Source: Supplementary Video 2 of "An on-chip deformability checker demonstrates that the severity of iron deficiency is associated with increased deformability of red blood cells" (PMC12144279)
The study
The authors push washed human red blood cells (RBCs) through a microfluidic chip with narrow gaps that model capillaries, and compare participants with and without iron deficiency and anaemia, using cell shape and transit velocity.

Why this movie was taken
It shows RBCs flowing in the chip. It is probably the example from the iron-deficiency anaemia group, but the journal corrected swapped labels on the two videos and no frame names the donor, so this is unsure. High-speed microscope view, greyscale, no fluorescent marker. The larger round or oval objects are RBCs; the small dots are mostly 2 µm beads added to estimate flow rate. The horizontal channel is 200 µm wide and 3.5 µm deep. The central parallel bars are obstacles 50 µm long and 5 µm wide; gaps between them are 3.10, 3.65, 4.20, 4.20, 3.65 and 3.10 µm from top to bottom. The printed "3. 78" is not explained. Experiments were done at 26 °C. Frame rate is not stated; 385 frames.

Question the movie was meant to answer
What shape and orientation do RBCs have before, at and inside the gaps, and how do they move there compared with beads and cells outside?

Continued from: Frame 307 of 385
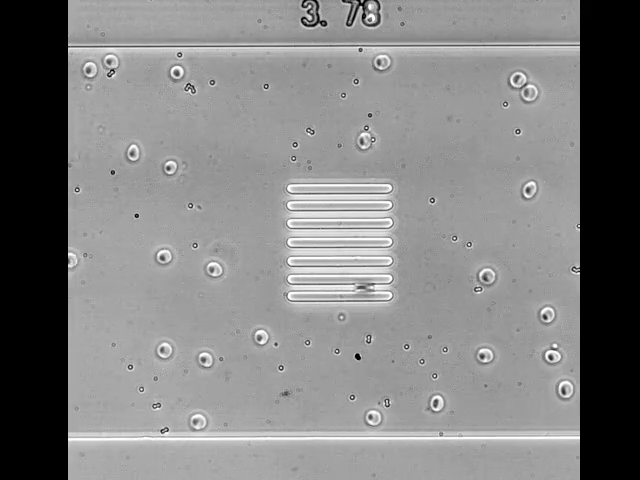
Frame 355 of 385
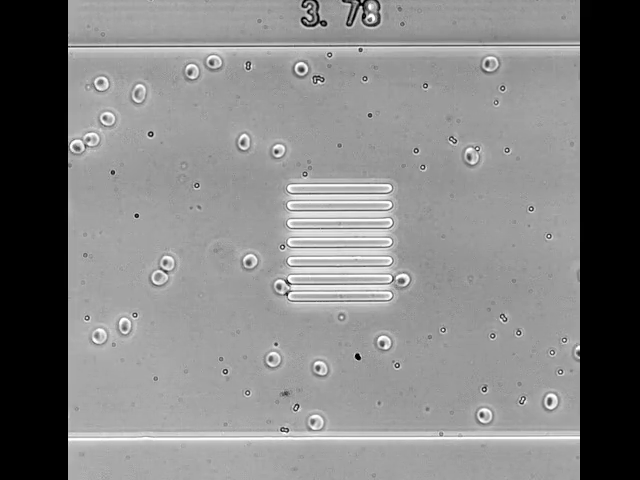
The red cell leaves the 3.10 µm gap and springs back to a nearly round face, so even the longest-held fold here is reversible. It keeps 0.4–0.45 µm per frame while its nose emerges past the bar ends and swells obliquely toward the array's midline; about half the cell is still held and streaked at frame 339. It comes clear at about 346 and is already nearly round, about 7 µm wide, by about 350. Most of the reopening thus happens as each part passes the bar ends, matching recoil of the bent membrane and spectrin network with little visible delay. Its pace falls to about 0.25, probably in the slow wake.

The next cell has drifted about 9 µm outward, past the 3.65 µm gap it was in line with, and now meets the mouth of the same 3.10 µm gap. For most of that drift the gap still held the departing cell, yet it shifted as far as the earlier cell did when all gaps were empty. Diversion around the array, rather than which gaps are occupied, therefore seems to choose a cell's gap. It slows from about 0.8 to 0.45 µm per frame and stays broad behind, with dark marks at the bar tips and a small nose starting to bend in.

The flank cell keeps its bead at its leading side, favouring attachment.

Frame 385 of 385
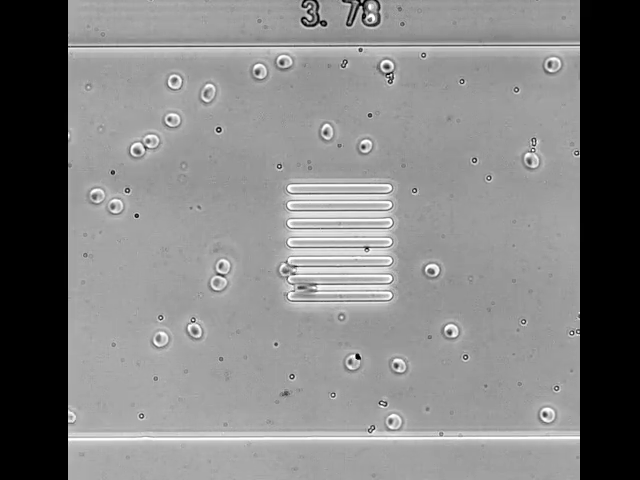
Two more red cells use the gaps by folding, so the movie ends with one confined and another halfway in. At the 3.10 µm gap, the touching cell narrows front first and is fully enclosed only after about 20 frames, slower than the previous occupant's entry, moving at about 0.3 µm per frame while its rear still bulges outside. It has not stopped at any point. It then glides at about 0.4 µm per frame as a body about 10–11 µm long, with similar dark streaks. It presented a slightly larger, more oval face than the previous occupant, which could explain both the longer body and the slower entry, but two cells cannot settle this.

Its follower starts in line with a bar end, drifts about 4 µm outward to the next 3.65 µm gap, and begins folding only at the mouth; its rear is still round outside. That drift is toward the occupied 3.10 µm gap, so fluid turned away from the occupied gap cannot be its cause; diversion around the array can. A bead in a 4.20 µm gap averages about 1.4 µm per frame, but neither cell's gap holds a bead for direct comparison.

The cell released earlier stays rounded and quickens from about 0.25 to 0.5 µm per frame, supporting wake flow as the brake. Folding here is gradual to start, stable in transit and reversible in every cell followed out.

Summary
A red cell crosses a gap narrower than its face by spending spare membrane: its flexible bilayer and spectrin network bend at the entrance, then recoil at the exit. Six cells used gaps here. The first was leaving a 3.10 µm gap at the start and was nearly round by frame 29. A second entered a 4.20 µm gap between frames 49 and 59 and was round by 130. A third entered a 3.65 µm gap between 73 and 85, left by about 155, and regained its original oval. A fourth touched a 3.10 µm gap at about 217, was enclosed by 235, came clear at about 346 and was nearly round by 350. A fifth took from about 351 to 375 to enter the same gap, and by 385 a sixth was half inside a 3.65 µm gap. None of these visibly stalled, but a seventh cell nearly stopped on the tip of the outer bar for about 10 frames before slipping around it. The array's resistance slowed approaching cells, diverted others around its flanks and left a slow wake. Elastic recoil and membrane folding are inferred from outlines and known red cell mechanics; no molecule was imaged.

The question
The movie answers shape well, and motion only partly. Before the gaps, cells show broad, round or slightly oval faces about 6–7.5 µm across (frame 49). At the mouth, the front narrows while the rear stays round (frames 55, 81, 385). Inside, cells lie lengthwise along the flow, about 9–11 µm long, with streaks suggesting folding (frames 107, 255, 385). Those lengths are close to what flat stretching would give in the wider gaps, and depth is not resolved, so the fold itself is unproven. Confined cells move about 0.75–0.8 µm per frame in 4.20 and 3.65 µm gaps and 0.4–0.45 in 3.10 µm gaps; once inside, beads in the wider two gaps move at 1.3–1.9, and flank cells reach about 1.2–1.5. No bead crossed a 3.10 µm gap, so the slower cells there cannot be separated from slower fluid. Outside, beads near a cell are typically slightly faster than it, but about a fifth are slower. The study's other video shows more elongated and irregular cells, but its optics and magnification differ and the labels are unsure. Without a frame rate or known donor, iron deficiency cannot be assessed.

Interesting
First, a cell's gap seems to be set by where it approaches. Between about 33 µm upstream and the mouth, cells near the array's midline and cells near its edge all moved outward, their distance from the midline growing about 1.7-fold in five cells. Two cells shifted by the same factor from the line of a 3.65 µm gap into a 3.10 µm gap, one when all gaps were empty and one while that gap was occupied for most of the approach. Diversion around the array therefore explains the steering better than occupied gaps do. I am fairly confident, though few cells were seen; tracking many cells beside occupied and empty gaps would test for a smaller effect.

Second, entry took about 10 and 12 frames in the wider gaps but about 18 and 24 in the 3.10 µm gap. The two cells in that same gap differed: the one with the larger face entered more slowly and was longer inside. Cell size could therefore mimic stiffness in a transit test. My confidence is low with two cells. Passing cells of measured volume through each gap, with membrane-labelled confocal imaging, would test this and the fold geometry.

Third, the third cell kept its individual shape through the squeeze. Its length-to-width ratio was about 1.22 before, 1.33 just after and 1.25–1.27 later, with the same tilt. This could be a shape stored in the membrane skeleton, or a fixed tilt, with a small stretch that relaxes slowly. Longer tracking and repeated passages of the same cell would decide.

